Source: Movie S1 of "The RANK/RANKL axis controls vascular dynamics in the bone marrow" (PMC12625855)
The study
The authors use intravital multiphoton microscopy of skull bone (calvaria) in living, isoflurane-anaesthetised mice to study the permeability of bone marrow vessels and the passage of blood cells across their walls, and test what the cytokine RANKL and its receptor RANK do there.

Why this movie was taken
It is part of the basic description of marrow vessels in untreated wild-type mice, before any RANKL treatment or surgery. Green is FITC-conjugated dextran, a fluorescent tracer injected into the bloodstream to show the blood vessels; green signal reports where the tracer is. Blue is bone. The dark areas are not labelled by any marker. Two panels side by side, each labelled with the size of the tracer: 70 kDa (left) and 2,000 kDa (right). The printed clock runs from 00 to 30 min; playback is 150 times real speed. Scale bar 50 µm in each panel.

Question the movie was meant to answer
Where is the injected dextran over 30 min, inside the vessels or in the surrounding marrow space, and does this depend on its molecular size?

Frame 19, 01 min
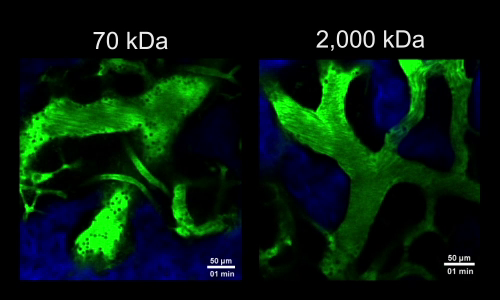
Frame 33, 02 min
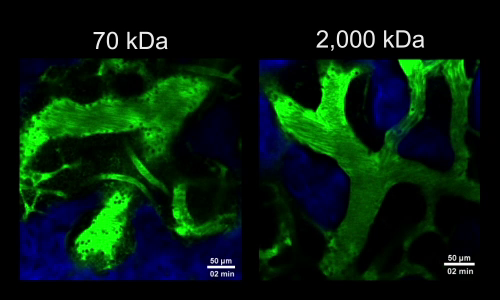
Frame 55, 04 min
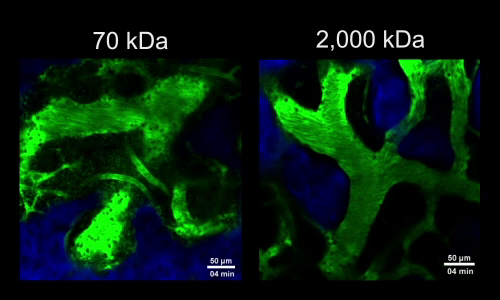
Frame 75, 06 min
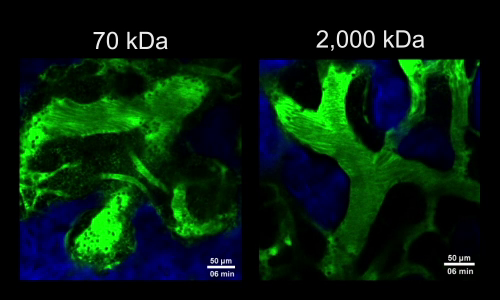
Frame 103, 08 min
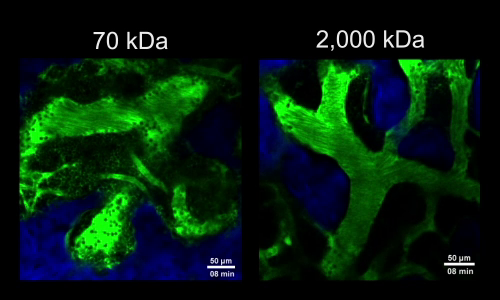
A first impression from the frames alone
The early plateau may mean 70 kDa dextran has nearly equilibrated, not that the wall is holding it back. Seen: the marrow signal rises quickly to about 8-10 min and then nearly levels while plasma stays bright and fairly constant. The notes mostly read this as a restrictive wall or balanced removal. Established: dextran excluded from cells fills only the fluid fraction of a tissue, so a densely cellular tissue at equilibrium remains far dimmer than plasma. Inference: the plateau, which notes put near one third of sinusoid plasma in the mesh and about 18% on average, could equal the accessible fluid fraction. The wall would then be highly permeable to 70 kDa, with an exchange time of only a few minutes. The same endpoint has opposite meanings under the two readings.

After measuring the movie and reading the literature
Marrow dextran plateau may reflect limited fluid space
In one mouse bone marrow field, a medium-sized blood tracer enters the spaces between cells within minutes and then nearly levels off, more likely because those small spaces are almost full than because the vessel wall holds the tracer back, although this movie cannot rule out that entry is simply balanced by removal.

Bone marrow is packed with cells that largely exclude dextran, so it would look dim even if the fluid between cells held as much tracer as plasma. The question is whether the early 70 kDa plateau shows this state or a restraining wall.

The decisive tests, bleaching a patch during the plateau and comparing a much smaller tracer in the same field, cannot be run. A simulation shows that near-equilibrium and balanced removal can give identical curves. So the cause is inferred.

The observation is real, in one field of one movie. Four of four regions rise quickly and nearly level by 8-10 min, and 91 of 114 small blocks reach 80% of their 28.5-min value by 10 min. The marrow/vessel ratio at 10 min is 0.29 in the mesh and 0.13-0.21 elsewhere. Drift is negligible, and normalising to bone signal keeps the shape. The display is clipped, so ratios are approximate. The plateau is not strict: all four regions creep up 8-23% while vessel signal falls.

Rapid exchange approaching a limited fluid space is my best reading, at about 0.6. How fast a block fills is unrelated to how bright it becomes, and in the paper's Fig. 1C marrow indices for 40 and 70 kDa are similar while skin separates them (n = 3). A wall that only slows entry, with no loss, does not fit.

Several results weaken it. Bright gaps approach vessel brightness in one region of four. The common 2-min constant appears only when a slow term is added; without it the constants are 3.0-5.4 min. Filling is slower away from visible vessels, so tissue transport or blur contributes. The 2,000 kDa pockets fill later by raw fraction, but their fitted constants are unstable.

The paper reports the 30-min ratio and checks kDa easily permeable; I found no time course or equilibrium argument in what I read. Figures 1-4 and 6, Figs S2 and S3 and both movies were viewed.

The idea is known. PMC7736317 fits marrow dextran with exchange rate and extracellular space, and PMC8341626 shows 70 kDa dextran surrounding most marrow cells by 4 min. What remains is a caution, at about 0.4: a 30-min 70 kDa index may be near its ceiling. The RANKL and RANK-knockout index tests used 2,000 kDa, which largely avoids this; Fig. 6 does not state a size in its legend.

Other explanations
1. Balanced removal (drainage, or cell clearance) holds marrow fluid well below plasma: about 0.2. For: identical curve; low bright-gap values in 3 of 4 regions. Against: similar 40 and 70 kDa indices would need matched entry and loss. Return through the same leaky wall is itself rapid exchange and belongs to the best explanation.

2. Partial exclusion (charge, matrix, closed spaces) so equilibrium lies below plasma even within fluid: about 0.1. Not separable here from a smaller accessible fraction.

3. Restrictive wall alone, with no loss: below 0.05. With vessel signal nearly constant, entry should keep rising; 91 of 114 blocks reach 80% of their final value by 10 min.

4. Artefact as main cause: about 0.05. Drift 0.3 px or less; bone signal rises 90 to 103 by 10 min rather than falling and normalising to it keeps the shape; large-sinusoid mean about 117, below saturation. Display clipping and gamma make absolute ratios uncertain.

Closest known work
Nearest: PMC7736317 (opened, passages). Two-photon time-lapse of 150 kDa dextran leaking in mouse calvarial marrow, fitted with a two-compartment model with equal rates in and out, giving K_trans and extravascular extracellular fraction V_ec. V_ec rose after radiation reduced cell number; in crushed femur, dextran content fell with cell count. Same: the level is treated as accessible space and the rise as exchange. Differs: 150 kDa, leukaemia and radiation; healthy V_ec value not found in the text read.

PMC8341626 (opened, passages). 70 kDa dextran visible outside marrow vessels by 33 s and around most cells by 4 min; interstitial FITC-dextran bleached less than labelled cells, attributed to continuous replenishment; a few cells take up dye. Same: tracer size, rapid filling, dark cells. Differs: no plateau or exchange fit.

PMC9476264 (search abstract only): says marrow fluid is often considered plasma-like, and its title says it is distinct.

Left as new: only applying this idea to this paper's 30-min index.

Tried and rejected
1. Marrow tracking vessel fluctuations as evidence of reversible exchange: correlations peak at 0.34-0.58, at lags from 0 to about 160 s differing by region, but vessel signal correlates 0.79 with bone signal, so the wobble is largely shared imaging change. Not used. (My first draft gave these lags in the wrong unit.)
2. Single exponential alone: worse in 4 of 4 regions. The AIC gaps of 90-186 ignore autocorrelation.
3. Separating equilibrium from removal by curve shape: impossible, maximum difference 0.0.
4. Late rise due only to a few uptake spots: top 5% of pixels hold 34% of positive gain, so unresolved.
5. Time constants for 2,000 kDa: unstable. With the slow term 1.57, 4.51 and 7.05 min, without it 82, 12.8 and 8.9. One of 3 pockets thus fits a short constant on a very weak signal, so no size comparison of constants is claimed, only of raw 10/28.5-min fractions.
6. 2,000 kDa ratio depends on the reference vessel: 0.03-0.11 to the brighter vessel, 0.08-0.26 to the dimmer one, so it overlaps 70 kDa ratios with one choice.
7. Slender vessel as plasma reference: one is dim and rises from 31 to about 50, probably out of plane.

